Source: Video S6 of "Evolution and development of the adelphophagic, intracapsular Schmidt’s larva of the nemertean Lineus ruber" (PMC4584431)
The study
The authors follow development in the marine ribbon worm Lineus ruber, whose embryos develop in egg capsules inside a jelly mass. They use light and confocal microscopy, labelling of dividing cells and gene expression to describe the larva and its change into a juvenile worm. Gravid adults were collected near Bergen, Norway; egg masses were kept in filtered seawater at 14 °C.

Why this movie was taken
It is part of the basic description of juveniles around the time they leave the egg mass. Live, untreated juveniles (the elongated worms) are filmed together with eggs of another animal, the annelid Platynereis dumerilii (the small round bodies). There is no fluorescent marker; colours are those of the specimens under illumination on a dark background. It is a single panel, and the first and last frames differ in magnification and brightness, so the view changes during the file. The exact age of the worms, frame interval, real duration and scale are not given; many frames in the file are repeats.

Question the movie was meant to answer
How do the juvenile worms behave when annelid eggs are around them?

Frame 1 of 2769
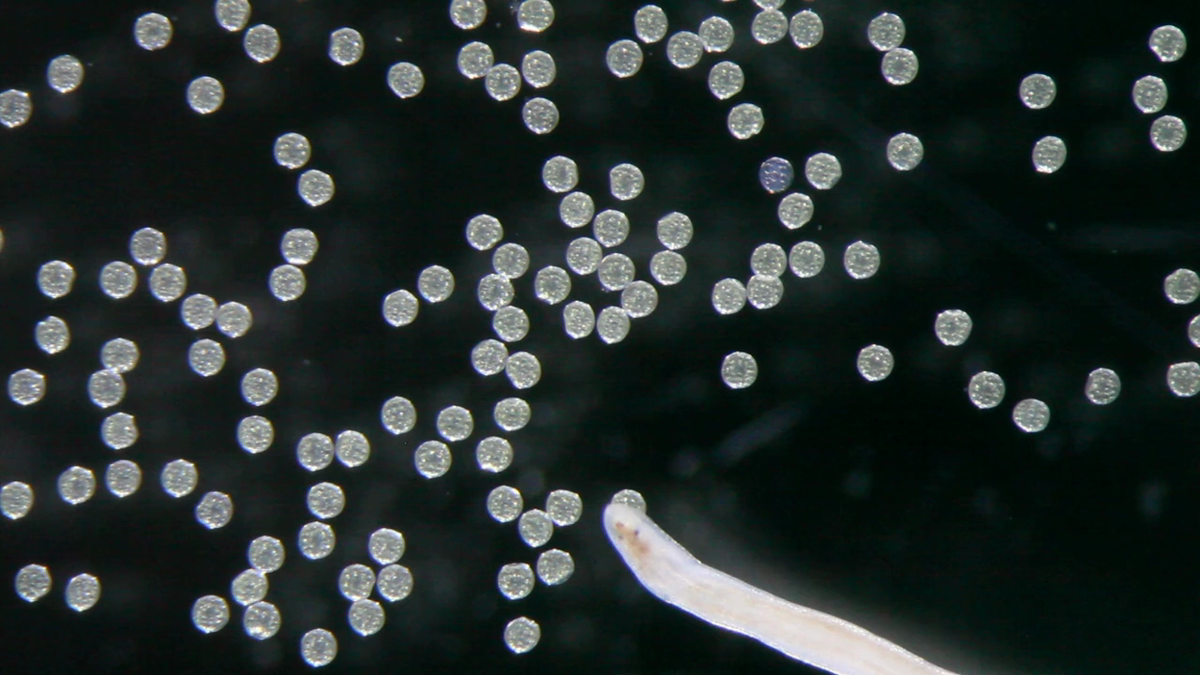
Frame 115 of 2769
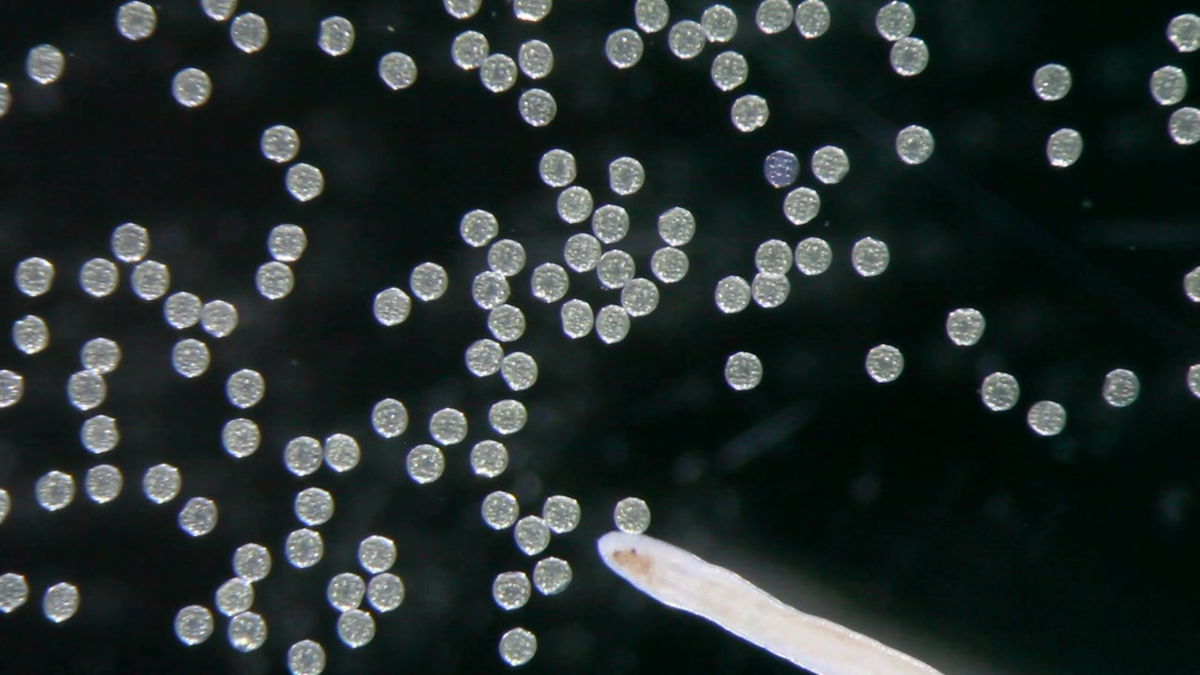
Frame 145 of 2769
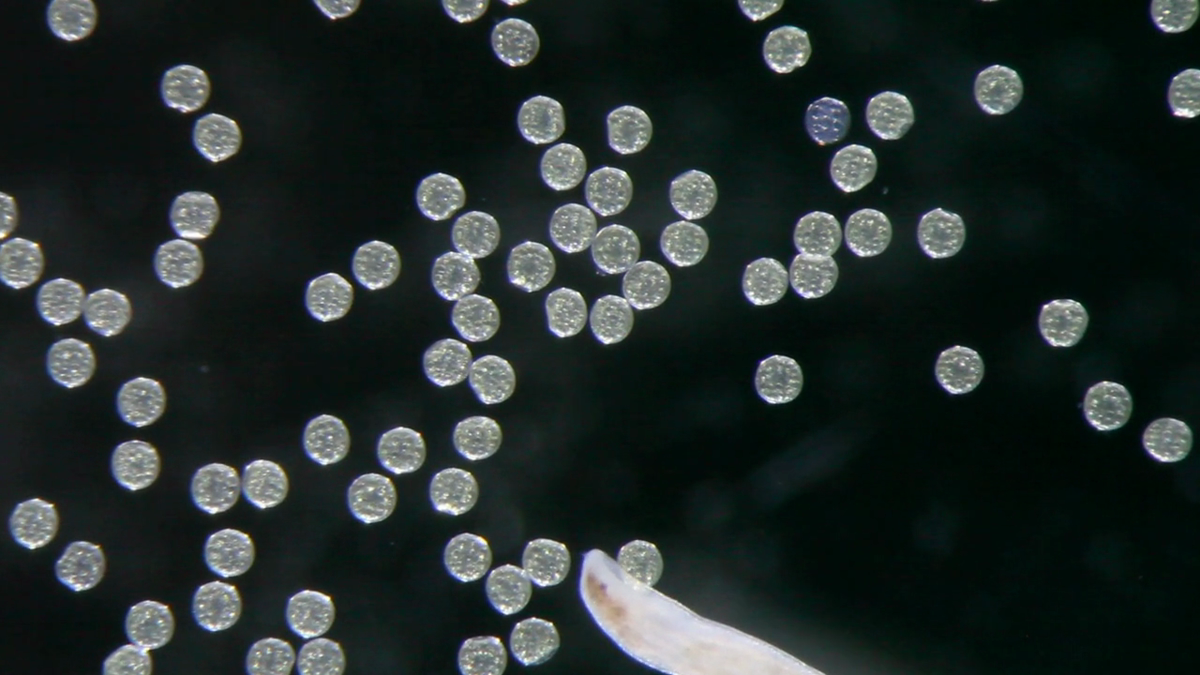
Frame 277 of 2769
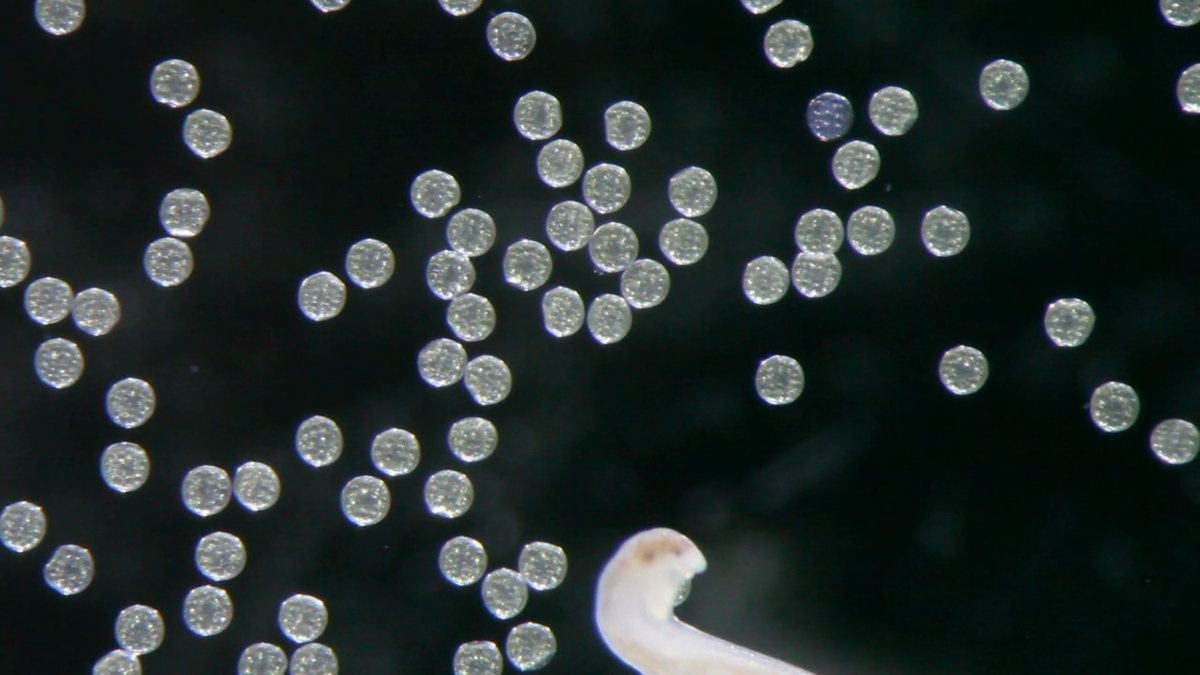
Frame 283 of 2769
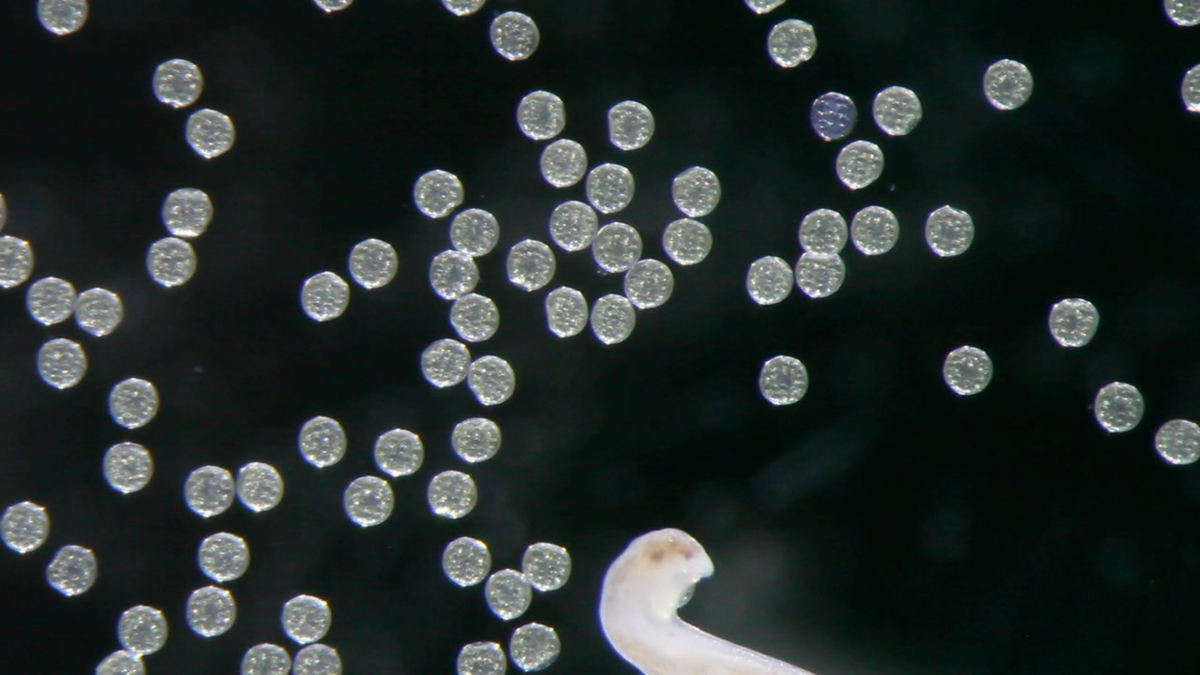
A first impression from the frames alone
The capture method changes with the worm's pigmentation, perhaps with age or individual. Seen: the wrapping worm (1-1537) has a pale trunk with only faint brown, and no proboscis appears in any of its visible meals. The striking worm (1581-2529) has a clearly browner dorsal trunk, even in close views where the eggs keep their usual look, and both of its captures begin with an everted proboscis. Relative to egg diameter the two bodies look similarly wide. Inference: these are probably different individuals, and use of the proboscis on eggs could begin, or become preferred, as the juvenile matures. The summary offered egg position, hunger or habit, but not developmental stage. Only about one worm per method is shown, and lighting, roll angle or egg layout could explain part of the difference.

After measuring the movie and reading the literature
Pale worm wraps eggs; brown worm shoots proboscis
In one edited film of young ribbon worms, a pale worm took about three eggs by curling its head around them while a browner worm caught two with its shot-out proboscis, but with about one worm per method the film cannot show that age or colour causes the difference.

What cannot be tested comes first: the film gives no ages, about one worm per method, and no worm seen using both methods. The claim that maturity sets the capture method is therefore untested.

The contrast itself is in the pixels. In 3 visible captures the pale worm slides its head over an egg, curls and draws it into the ventral mouth; 0 of 3 show an everted proboscis in the frames inspected, with every fifth frame decoded. In 2 of 2 captures the brown worm, or two brown worms, everts a white proboscis (1626, 2071), coils it around the egg and reels it in. Ingestion is then alike in both: the head bends and the egg passes into the mouth. Only the first step differs.

The colour difference is real but easily overstated. Normalised to eggs, the brownest trunk pixels read 1.10-1.25 in the wrapper and 1.16-1.63 in the striker. With the eyespot side to camera they are 1.16-1.25 against 1.31-1.63. Against this, the striker's underside reads 1.16-1.20 and its low-zoom frames 1.19-1.21, both within the wrapper's range. Widths are similar.

Pale and brown worms lie together under one light at 2716, and the first strike field shares eggs with that closing scene (22 of 48, mirror null 8). Lighting therefore does not explain pale versus brown there. The wrapper's own field matched neither (8 vs 9; 9 vs 9), so its dish and session are unknown. I infer two individuals at about 85%.

Age is a weak explanation. Hatchlings vary in size and morphology, and less matured ones sit in the same mass. MOESM7 shows pale and brown juveniles side by side. The proboscis is present at 25 days and innervated at hatching. Egg position alone also fails: the pale worm's tip touched eggs at 741-846 without a strike. That same fact leaves open a real difference between the worms. Hunger and habituation are untestable.

The source says juveniles can prey on eggs; the passages read do not say how. The nearest paper opened reports that heteronemerteans may swallow slow prey without eversion. What is left is a juvenile, egg-eating case of a known option; the link to pigment is a hypothesis needing staged, singly housed worms.

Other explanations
1. Maturation switch (pale/younger wraps, brown/older strikes), about 10%. For: body pigment appears late, after about 40 days. Against: about one worm per method; ages unknown; hatchlings vary in size and morphology and less matured juveniles remain in the same mass; no width difference; proboscis innervated at hatching.
2. Egg position as a contributor, about 25% (overlaps with the main reading). For: at 1616-1621 the egg is dead ahead; at 141 the wrapper's egg is beside or under the head. Against: eggs at the wrapper's tip at 741-846 drew no strike.
3. Hunger or habituation as a contributor, about 20%; feeding history unknown, untestable.
4. Same worm, colour difference from roll or lighting, about 12%. For: the striker's underside and low-zoom frames overlap the wrapper; the wrapper was not placed in the same dish. Against: eyespot-side views differ; pale and brown worms coexist in one frame.
5. Brief or hidden eversion by the wrapper, below 10%: only every fifth frame was decoded and the start of the 601 egg is cut. Against: the striker's eversions span several decoded frames.

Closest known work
Nearest: PMC6410017 (opened): attack 'does not even necessarily involve proboscis evertion'; Cerebratulus lacteus can locate and swallow slow clams, Lineus sanguineus uses the everted proboscis on polychaetes. Same: the proboscis is optional in heteronemerteans. Left as new: juveniles of L. ruber, annelid eggs, both routes in one film (0 of 3 and 2 of 2 captures by proboscis).
PMC4584431 (source, opened): egg predation, variable hatchlings, late pigment; capture method not described in the passages read.
PMC8400761 (opened): 42-day L. ruber have proboscis nerves; no feeding data.
PMC8149456 (leeches, opened): ingestion mode changes with age in Alboglossiphonia; analogy only.
PMC8511007, PMC5419566 (egg-eating Carcinonemertes; listed in a check, not opened).
McDermott and Roe 1985, the review of nemertean feeding, is cited in PMC6410017 but was not read, so absence from print is not established.

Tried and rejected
Whole-body colour without matching view: overlapped. Lighting as the whole cause of pale versus brown worms in the dish: rejected by the mixed-colour frame, though not for the wrapper specifically. Linking wrap and strike fields: 1616 to 476 gave 8 vs null 9; 476 to 2691 gave 9 vs 9; frame 1 to 2691 gave 18 vs 10 at scale 0.77, inconclusive. Positive control 476 to 601: 33-34 vs null 7. Strike shots 3 and 4: 4-5 vs null 2-3, too few eggs to prove one worm. Only part of the 1616 field (22 of 48) matched 2691. Strike end to closing scene: 4 vs 3 and 6 vs 5, uninformative. Body length not used because attached eggs contaminate the outline.

